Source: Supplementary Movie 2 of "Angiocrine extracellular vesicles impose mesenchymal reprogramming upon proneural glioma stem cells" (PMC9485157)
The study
The authors culture patient-derived human glioblastoma stem cells, of proneural or mesenchymal subtype, with endothelial cells, their conditioned medium or their extracellular vesicles, and test what these do to the cells' growth, shape, markers and movement. The stem cells are normally grown in suspension in serum-free medium, where they form spheres.

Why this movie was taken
It tests whether material released by endothelial cells acts on the stem cells without contact. Proneural line GSC1079 is incubated in endothelial-conditioned medium (the methods give a 1:1 mix with fresh medium); Supplementary Movie 1 is the partner, with the cells' own conditioned medium. Which endothelial cells supplied the medium is not stated for this movie. Single panel, greyscale transmitted light, no fluorescent marker. Incucyte live imaging in a plate well, 10x; the methods give one image every 30 min for 7 days. No clock or scale bar is visible in the two frames seen, and the exact span of the file is not stated.

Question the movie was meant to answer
How do proneural glioma stem cells arrange themselves, change shape and move over time in endothelial-conditioned medium?

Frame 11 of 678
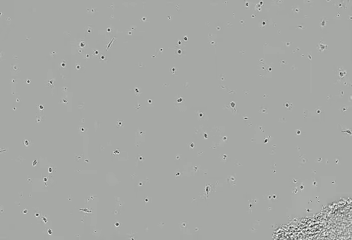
These are proneural glioblastoma stem cells, which retain self-renewal and neural-progenitor-like traits. In serum-free suspension they attach weakly to plastic, and cohesion between cells plus division normally builds floating spheres. In the tumour, such cells often live beside blood vessels, where endothelial cells supply soluble factors, matrix proteins and extracellular vesicles. Here only endothelial-conditioned medium is present, so any response must come from released material rather than contact. Such material could promote attachment and spreading, change motility, alter proliferation or shift the cells' state; shape and movement alone will not say which molecule or vesicle is responsible.

At this early point most of the field holds dispersed, solitary cells. Most are compact and round, refracting light into dark centres with bright rims, as expected of cells that are barely spread. A few sit in pairs, which could be recent divisions or chance contacts, and a few are elongated or irregular, suggesting that some have already begun to attach and polarise. The smaller, fainter specks are probably debris or out-of-focus cells. A dense granular mass has just come into the lower right corner: it is absent from the first image, has a rounded edge when it arrives and has already changed outline by now, while the cells around it hold their places. It is therefore a loose, mobile body, most likely a sphere that formed before filming, rather than a mark on the well.

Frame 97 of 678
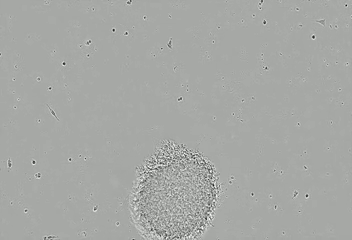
A large, multicellular aggregate, probably a preformed tumour sphere, is moving freely through the culture. Assuming it is one body, it rises from the lower right corner along the right side, crosses to the left half of the field by about frame 35, then comes to rest at the lower centre by frame 39. The solitary cells and debris hold their places throughout, so the sphere itself is travelling and the field is not shifting. Its outline also changes from oval to round between images. Jumps of about its own diameter per image fit drifting or rolling in the medium far better than crawling; it stays near its last position from then on, although whether it is anchored is unclear.

Once there, it becomes somewhat narrower and rounder and its outer band grows more distinct, consistent with cells tightening their mutual adhesions, though rotation could also change its outline. Most single cells just above its resting place vanish as it passes, so it has probably swept them up or displaced them; only capture would make it grow.

Elsewhere, a few cells extend into bipolar spindles, some only briefly, while most remain compact, so attachment and polarisation are still limited.

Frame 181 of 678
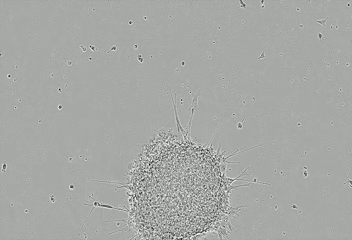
The sphere has begun to grip the substrate and send out its edge cells, the first steps of invasion-like outgrowth. Its rim is smooth at first, then sprouts short, thin processes at the top and on one flank by about frames 107–111. By about 119 they arise on both sides, and they then lengthen while the sphere stays in place, so it is now probably anchored. Integrin adhesion at the tips, with actin and microtubules extending the shaft, would explain such straight, seemingly taut processes.

Some processes carry a thickened, probable cell body away from the rim, often with a forked leading end, yet remain linked to the sphere. On the upper right flank the outcome goes further: a forked leader pulls on a thinning tether until 173, and by 177 leader and tether are gone while a compact cell sits just beyond. The tether probably gave way and the freed cell rounded up, though the compact cell could have come from elsewhere.

The sphere also widens by about a quarter, through division, flattening or both. Most solitary cells stay compact, with few spindles, so outgrowth is concentrated at the sphere. In the companion movie in the cells' own medium, spheres stay smooth-rimmed and drift in and out of view with no visible processes, which supports an effect of the endothelial medium, although that is a single well.

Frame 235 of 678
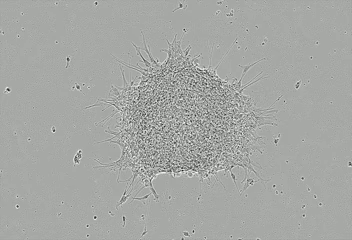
The sphere is changing from a compact ball into a spreading, anchored colony that sheds motile cells. Its body widens gradually by about a third and loses its contrasting outer band, as expected if cell-substrate adhesion is overcoming mutual cohesion and flattening it; division may add cells. Processes multiply around most of the rim.

Some cells now leave completely. The tethered cell on the left flank detaches early, becomes branched, then ends compact, perhaps rounding for division or losing adhesion. Above the sphere, forked cells advance outward while their trailing threads thin, a lead-process-then-body migration resembling that of neural progenitors. Around frames 211–215 one of these leaders gives rise to, or is joined by, a second cell and one of the two goes free. Between 223 and 227 the remaining leaders abruptly lose their forks and threads, with rounded bodies nearer the rim in their place; by 231 those are no longer distinct. Long extension is therefore followed by sudden loss of adhesion, not by steady escape. The lower edge, newly in view, forms a smooth concave arc between protrusive corners, suggesting tension between anchored points.

The final jump is a field shift, since the sphere and surrounding cells move together.

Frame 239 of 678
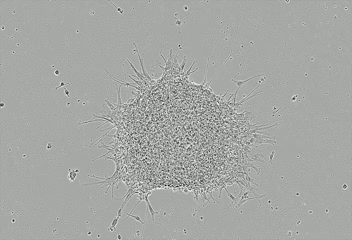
The colony keeps its anchored form while its edge cells continue to explore and pull outward. Body and bystander cells move together between frames, so that displacement is another field shift rather than colony migration. Relative to the sphere, several upper-left and lateral processes reach slightly farther, whereas the body barely widens. Process extension is therefore faster than whole-colony spreading, probably because a few cells' actin and microtubules can advance a tip quickly, while flattening requires many cell-cell contacts to rearrange.

At the lower left, the leading cell advances outward and the strand behind it becomes longer and thinner. It remains tethered, so adhesion to neighbours has not yet given way. The forked cell at the upper right gains a clearer side branch, as if testing another direction. The concave lower arc persists, consistent with sustained tension.

Among solitary cells on the left, a branched one appears to have moved next to a neighbour, suggesting motility is not confined to the sphere.

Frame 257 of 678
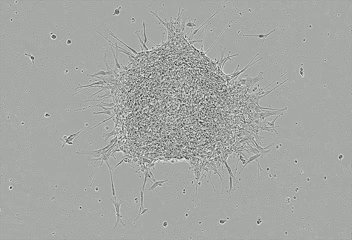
The colony continues to release cells as well as extend them. The forked cell at the upper right lets go of the rim early, shortens, then stretches into a free bipolar spindle. A cell at the upper left also leaves as a spindle, moves outward and becomes more compact, so the elongated shape is reversible. Such release probably requires the trailing adhesions and contacts to fail under contractile pull.

Elsewhere cells stay connected. The lower-left strand lengthens greatly, with one body partway along and a branched leading tip, and a parallel strand grows beside it. This suggests cells following one another in a chain. The upper rim is drawn into a tapered neck, so traction there seems concentrated on a few anchored leaders, while the body as a whole widens by only about a tenth, so leaders still outpace it.

The small cluster to the left, previously compact, elongates and extends a process toward the colony; whether it is guided by a cue is unknown. The solitary left-hand pair separates again, so its contact was brief.

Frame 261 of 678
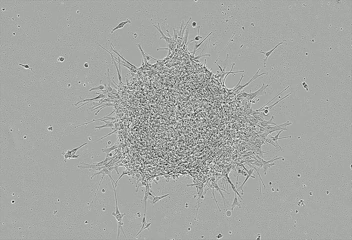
The escaping cells are advancing in strokes, with the leading process going first and the cell body catching up. Once the whole-field shift is discounted, the tip of the strand beside the lower-left one barely moves, yet the thickening midway along it is now near its fork. In the lower-left strand, the body midway is no longer distinct and the material sits at the branched front, leaving a thinner thread. This resembles the nuclear translocation of migrating neural progenitors, probably driven by actomyosin and microtubule motors.

Free cells keep reshaping. The upper-left cell re-extends from compact to spindle, and the right-hand spindle shortens its trailing arm and grows a new one, as expected when a cell turns. The solitary left-hand cell moves away from the colony.

The colony body scarcely widens, but its lower arc roughens and loses its bright rim, so cells there may be starting to spread. Round cells now sit at the neck and right flank; whether they are dividing, detached or drifting is unclear.

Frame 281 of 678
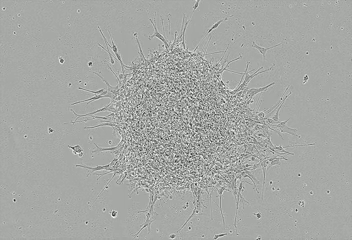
The colony is shifting from anchored corners and tense arcs to more even spreading around its base. Its lower concave edge stays scalloped at first, then fills in over a few frames and bulges outward, bearing new processes, which supports the earlier idea that cells there were starting to spread. The upper neck meanwhile broadens into a dome. Probably cells behind the leaders gained their own adhesions, relaxing the tension between anchored points.

Escape proves reversible. The free upper-left spindle lengthens, turns compact, then apparently returns to the rim and re-extends among its processes. The lower-left chain does not persist: its leading body passes out of view, the remaining strand shortens, and a cell on it rounds up and ends separate from the colony, through mitosis or lost adhesion.

Near the former neck, a round cell respreads and two diverging cells follow, suggesting but not proving division. The right-hand spindle becomes three-armed with little net travel, while the far-left cell migrates out of view.

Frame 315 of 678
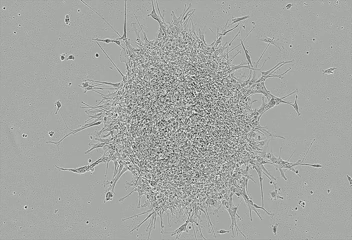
The colony is now spreading as a sheet rather than only reaching with leaders. Its body pushes outward most at the upper and lower margins, becoming about a fifth longer in that direction, while debris stays in place, so this is not a field shift. A tense concave arc on the upper right persists, then fills with fine processes, while another opens beside the lower-left strand and later roughens. This supports cycles in which leaders anchor, tension builds between them, and followers spread into the gap; division may add cells.

Traffic runs both ways. A compact cluster off the left flank moves onto the lower-left strand, where an elongated body later replaces it. A cell leaving farther up the left rim becomes compact, drawing a long thread behind it. The free upper-left round cell stretches, migrates outward and rounds again beside a neighbour, so rounding here need not mean mitosis or death. A long right-flank strand disappears abruptly, probably by retraction or release.

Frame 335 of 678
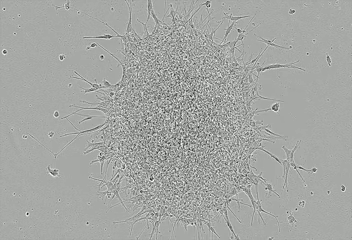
The colony continues to spread, but its outer strands are now breaking into individually moving cells and small groups. The body advances modestly at its upper and lower margins while stationary debris holds its place, and fine processes fill the old right-flank arc.

At the lower left, the strand's material gathers into a body at its far end, thinning the link behind it. The tether then disappears within a few frames, leaving a compact free cell. Slow pulling followed by abrupt release suggests that contraction finally overcomes adhesion to neighbours. At the lower right, a branched cell group moves outward and ends linked by essentially one slender process, so some cells migrate while still joined.

Leading is not a fixed role: the right-flank leader loses its elongated front and rounds up while still tethered, through mitosis, stress or weakened adhesion. Near the upper left, one of two neighbouring compact cells elongates and travels toward the colony, ending beside a rim process, so traffic still runs both ways.

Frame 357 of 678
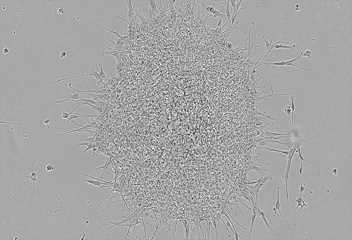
The colony keeps widening as gaps behind anchored leaders fill. On the upper left flank, a compact cell at the end of a tether is drawn back toward the rim. The smooth arc below it persists, then roughens and is largely filled by the current frame, which again fits followers spreading between anchor points.

Some free cells may now be dividing. The compact cell that broke off the lower-left strand becomes two-lobed and then appears as two neighbours, one of which spreads into a star-shaped cell. On the right flank, the rounded, tethered leader enlarges, then a spindle appears against a round cell and the tether is lost. Mitotic rounding followed by respreading would explain both, so mitosis is now more likely for that leader, though chance contact remains possible.

The lower-right group does not simply escape. Several colony processes now converge on its hub, which has become hazy, perhaps from cells lifted out of focus, while its outer arms lengthen into a chain of bodies.

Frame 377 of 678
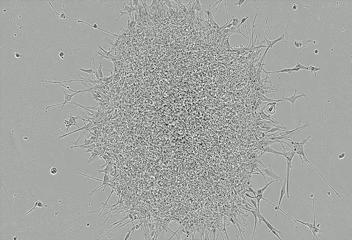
The colony widens only slightly, while its outer chains break and rejoin in new arrangements. At the lower right, the beaded chain below the hub is gone almost at once, but its terminal group stays linked through a long process to a neighbouring spindle: losing one contact need not free a cell. The hub's haze clears just as quickly, so it was probably floating material, not cells lifted from the colony. At the upper right, a forked cell's leading partner separates late. At the upper left, a compact cell joins the long tether, elongates and moves along it toward the colony, probably using it as a track.

Two possible daughter pairs diverge. In each, one cell extends while its partner stays round: the left one elongates and migrates away, whereas the right one becomes three-armed as its round partner moves to the rim. Such persistent rounding weakens my mitotic reading; poor adhesion or stress also fits.

A smooth bay opens at the upper right and persists, consistent with sustained edge tension.

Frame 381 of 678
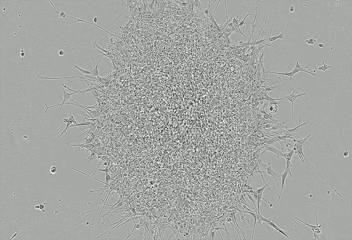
The colony keeps its overall size while its edge cells rapidly trade contacts and reshape. At the upper right, the outermost cell of the short chain is now clearly separate and star-shaped, and the cell it left has become compactly three-armed. Losing a neighbour, or releasing tension, probably frees both to extend in new directions. The smooth bay nearby narrows and roughens, so cells seem to be closing it now, as at earlier arcs.

At the lower right, a hanging strand shortens and loses contact with the long process beneath it, while a neighbouring spindle still joined to the colony pushes farther outward. On the left flank, a compact cluster spreads into a branched form. By contrast, the free three-armed cell at the lower left draws in its arms. Spreading and rounding are therefore local and probably reversible.

The compact cell on the upper-left tether now sits beside it, so my reading of the tether as a track is weaker; a brief attachment fits as well. Individual cells within the dense body cannot be followed.

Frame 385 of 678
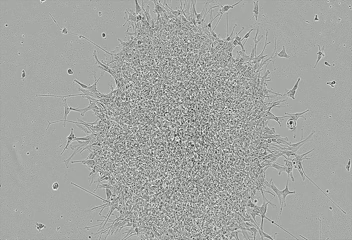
The colony holds its size while its outer cells switch partners and shape all around the rim. The body and bystanders jump together, so this is another field shift. Each image is held for about four frames in this movie, so these frames span a single imaging step: the stillness before it is not a pause by the cells, and the changes arriving together are not a synchronous response. What the step does show is how much an edge cell can reshape between two successive images.

At the upper right, the spindle at the end of a process has detached and spread into a triangle. The three-armed cell below draws in its outer arm and becomes a wedge. Its former partner, star-shaped and free, rounds up, while a nearby compact cell stretches into a spindle. Losing a neighbour therefore does not consistently promote spreading, which weakens my earlier suggestion.

The large round cell on the right flank now lies well outside the rim, beneath a forked cell that has lost its downward arm. It was probably carried or drifted, since it stays round. The smooth bay has narrowed further among fine processes, consistent with followers filling it.

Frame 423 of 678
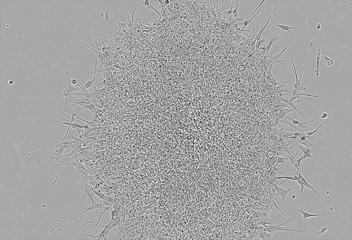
The colony's followers are catching up with its leaders, so the body widens by roughly a tenth while debris stays in place. Smooth bays on the left flank and beside the upper neck persist at first, then fill with cells and fine processes by the current frame. This again fits tension between anchored points relaxing as cells behind gain adhesions; division may add cells. The long left process keeps its length as its base and tip advance together.

Exchange continues both ways. The round cell at the lower left elongates, travels to the rim and joins it. At the lower right, a many-armed cell detaches early, narrows into a spindle, then respreads free of the colony. At the upper right, the free compact cell spreads beside a neighbour that has lengthened into a spindle.

The large round right-flank cell meets the tip of a colony process by 389, shows two adjoining bodies at 393, and these sit on the strand as a dark pair from about 397 to 411. Division would explain the doubling, but neither body spreads during those frames as daughters usually do, so a stressed or dying cell, or a chance pairing, remains possible.

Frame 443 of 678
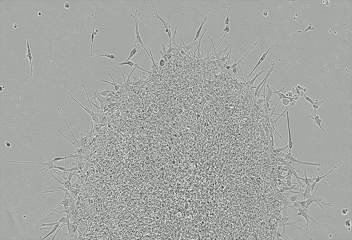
The colony's outer cells keep cycling between anchoring, rounding and respreading, while the body widens modestly. The late jump is a field shift that brings the upper margin back into view. Leaders and short chains radiate from it, with free spindles beyond, so outgrowth occupies all the visible rim rather than favouring one flank.

On the lower right, a cell body moves from the hub along its long process, and the link behind it disappears by frame 440, leaving a free spindle. This again fits a leading process followed by nuclear translocation, then release; division at the hub is also possible. Nearby, the free spread cell rounds, then becomes a spindle. A round right-flank strand cell also lengthens, so rounding was temporary.

At the upper right, a spindle gains a rounded body and later gives way to two neighbouring cells that separate. Division could explain this, but the adjacent free cell may have joined it. The round-cell clump now touching the rim appears abruptly and probably drifted in.

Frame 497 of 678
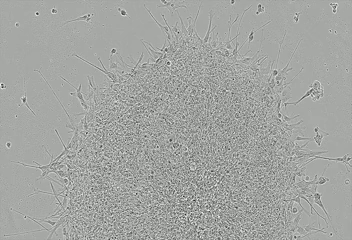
The colony keeps advancing as a sheet: its body widens by roughly a tenth and the upper margin moves outward, while stationary debris rules out a field shift. Followers, probably joined by new daughter cells, are catching up with anchored leaders. The long left process shows this best, since its tip hardly moves while the margin closes in behind it.

Leaders differ in persistence. On the right flank, a cell body reaches the far end of a long process by frame 461 and stays there, still tethered. The long upper-left strand lengthens and lasts until about 477, then comes apart: by 481 the body along it bulges sideways on a thinner thread, by 485 it is compact, and by 489 a rounded cell appears free in the gap, so release rather than retraction best explains the loss. The tall spindle on the right flank shortens and is absorbed by the advancing rim.

The round-cell clump leaves the rim early and joins the outer branched cells. It then stays local, ending attached to an elongated cell that reaches back toward the colony, so it is not simply drifting. The free left-hand spindle rounds up for most of the interval, then re-extends without an evident division.

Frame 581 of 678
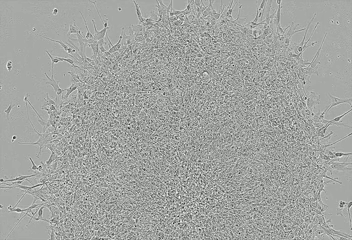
The colony continues its sheet-like advance: its body widens by roughly 15–20%, and both shoulders fill out most, so the narrow dome becomes broad. This interval spans more images than earlier ones, and the pace per image is much the same as before, so the large gain reflects time rather than acceleration. Part of the upper margin's displacement is a small field shift, but that cannot explain widening on both flanks. A coarse-textured core persists as the finer-textured zone around it broadens, which fits a thick centre feeding a flatter skirt, probably through spreading plus division.

Leaders remain all around the rim, but followers occupy ground once crossed only by processes. A smooth bay opens on the right flank by frame 525 and a scalloped edge persists there as the margin moves outward, so tension and filling appear to proceed together.

The right-flank clump loses its elongated partner by 519, has one again at 523–531, sits isolated by 539 and is gone by 547; a similar clump then appears briefly on the upper margin. Loose attachment and drifting now look likelier than I suggested. The free left-hand spindle becomes star-shaped, showing that detached cells can still spread.

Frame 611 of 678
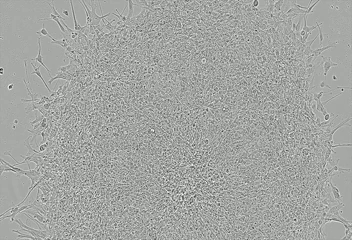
The colony keeps advancing as a sheet, its body widening by only a few per cent over this shorter interval, mostly on the upper left shoulder; the right flank holds nearly still. Much of the upper margin's apparent rise is a field shift between frames 586 and 591, when the debris moves with it. The coarse core persists inside the finer skirt, still consistent with a thick centre feeding a flatter margin.

Edge cells cycle rapidly between adhesion and rounding. The upper-left leader pulls outward, loses its link and rounds by 596, then elongates and rejoins its chain by 601. Just below, a spindle branches and moves farther from the rim. Beyond the left flank, the free star-shaped cell rounds, stretches into a spindle, then rounds again.

Off the upper right flank, a spread cell is apparently replaced by a dark, two-lobed body at 601, then by a star-shaped cell with a smaller neighbour. Division is plausible, but a chance meeting cannot be excluded.

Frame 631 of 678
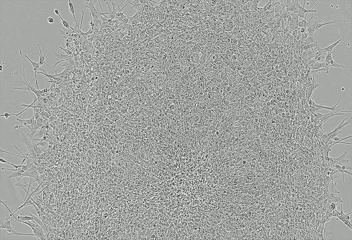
The colony advances slowly over these few images, while its edge cells continue to meet, part and change shape. With debris holding its place, the body gains only a few per cent, mainly on the upper left shoulder where followers fill in behind leaders, while the upper right shoulder does not advance. So short a stretch cannot show whether spreading as a whole is stopping. The coarse core persists, and texture changes inside it are too small to trace cells.

The upper-left leader reaches the spindle below it by frame 621, but they separate by 624. The lower cell then becomes three-armed; a round cell nearby by 628 may be the leader, detached. Seen only before and after, such a pair might pass for daughters, which is why I remain cautious about division.

Beyond the left flank, the free round cell travels along the margin with little elongation, then is linked to a colony process by 631. It could be drifting or weakly attached, then captured.

At the upper right, the free star-shaped cell now adjoins a spindle and the advancing rim, so the colony reincorporates escapees as well as releasing them.

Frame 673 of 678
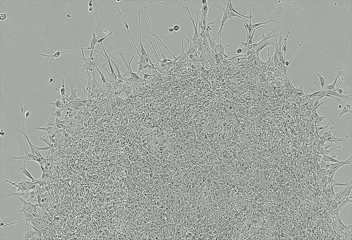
The colony is still advancing as a sheet: both shoulders move outward and the body widens by roughly 5–10%, even though its flanks now come close to the edges of the field, which hides some of the gain. Field shifts, around frames 645–652 and again after 666, bring the upper margin back into view; its apparent retreat is not contraction, and the coarse core has probably just left the field. Measured against the substrate, that margin now lies beyond where it stood when last in view.

It shows many slender leaders fanning outward, several with bodies well along their processes and continuous sheet behind them. Invasion-like outgrowth and sheet advance therefore continue together. Neighbouring leaders point outward, possibly because uncrowded substrate lies that way; a diffusible cue cannot be judged here.

At the upper right shoulder, a broad smooth bay opens by about 657 and persists between protrusive corners, and a rounder bay lower on the right flank also lasts. Both fit sustained edge tension, with filling not guaranteed within this time. Beyond the left flank, a free spindle persists to 666, then is apparently replaced by a round cell, again suggesting reversible adhesion rather than death.

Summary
Proneural glioblastoma stem cells balance cell-cell cohesion, which holds a sphere together, against substrate adhesion and traction, which pull it apart. Here the balance shifts toward adhesion. The file holds about 162 separate images, each shown for about four frames; at one image per 30 min that is about 80 h, but the interval for this file is unstated, so I use frame numbers. A preformed sphere drifts or rolls through the field (frames 7–39) while the solitary cells around it stay put, then settles. It sprouts edge processes by about 107–111 and is probably anchored by 139. A first leader probably breaks free near 177 and others follow by 257, as the sphere flattens. Leaders anchor and smooth, probably tense bays form between them; many later fill with followers (about 281–443), so radial outgrowth becomes sheet-like spreading. The visible body roughly doubles in width between 257 and 673, at a fairly steady pace with no clear final slowdown, though its flanks end close to the edges of the field. Division probably contributes, but how much is unknown. Free cells alternate between spindle, branched and round forms, and some rejoin the colony. Slender leaders still fan outward at 673.

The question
In endothelial-conditioned medium, the sphere's cells attach, send out long processes and spread as a continuous colony, while single cells and short chains migrate from its rim. Frames 107–181 show attachment and sprouting, 177–257 release, 281–335 the change to sheet spreading, and 443–673 continued outgrowth. Most originally solitary cells stay compact in the early frames.

The own-medium control (Supplementary Movie 1) looks different: its spheres remain compact and smooth-rimmed, drift in and out of view to the end and show no radial processes. A second line, GSC157, gives a parallel result: with the cells' own vesicles, brief spreading gives way to round floating spheres (Supplementary Movie 3), whereas with endothelial vesicles cells stay spread in branching clusters (Supplementary Movie 4). Together these support endothelial released material as the cause, with vesicles one plausible carrier. Each condition is one well, starting spheres are not matched, and this movie cannot separate soluble factors, matrix proteins and vesicles or show a change in subtype or stemness.

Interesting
First, early outgrowth is concentrated at the sphere, while most solitary cells stay compact. Crowding may supply survival signals, matrix or traction; alternatively, the solitary cells may be dying. The contrast is fairly clear, its cause is not. Plate intact and dissociated spheres in the same medium with a viability dye, and block integrins.

Second, smooth bays between anchored leaders often fill, although some persist (657–673). Tension may both shape the margin and delay followers. I am moderately confident. Laser-cut a leader, measure traction and inhibit myosin II; recoil or loss of bays would support this.

Third, bodies advance along already extended processes (261, 443), tethers thin and then vanish abruptly (173–177, 331–335, 477–489), and cells round and re-extend, often without evident division. Migrating neurons likewise extend a leading process and then move the cell body, with actomyosin and dynein driving the nucleus (PMC7490296). Reshaping is clear; nuclear movement is inferred, and identities are sometimes uncertain. Track labelled nuclei and membranes at shorter intervals, use a mitotic reporter, and inhibit dynein or myosin II.

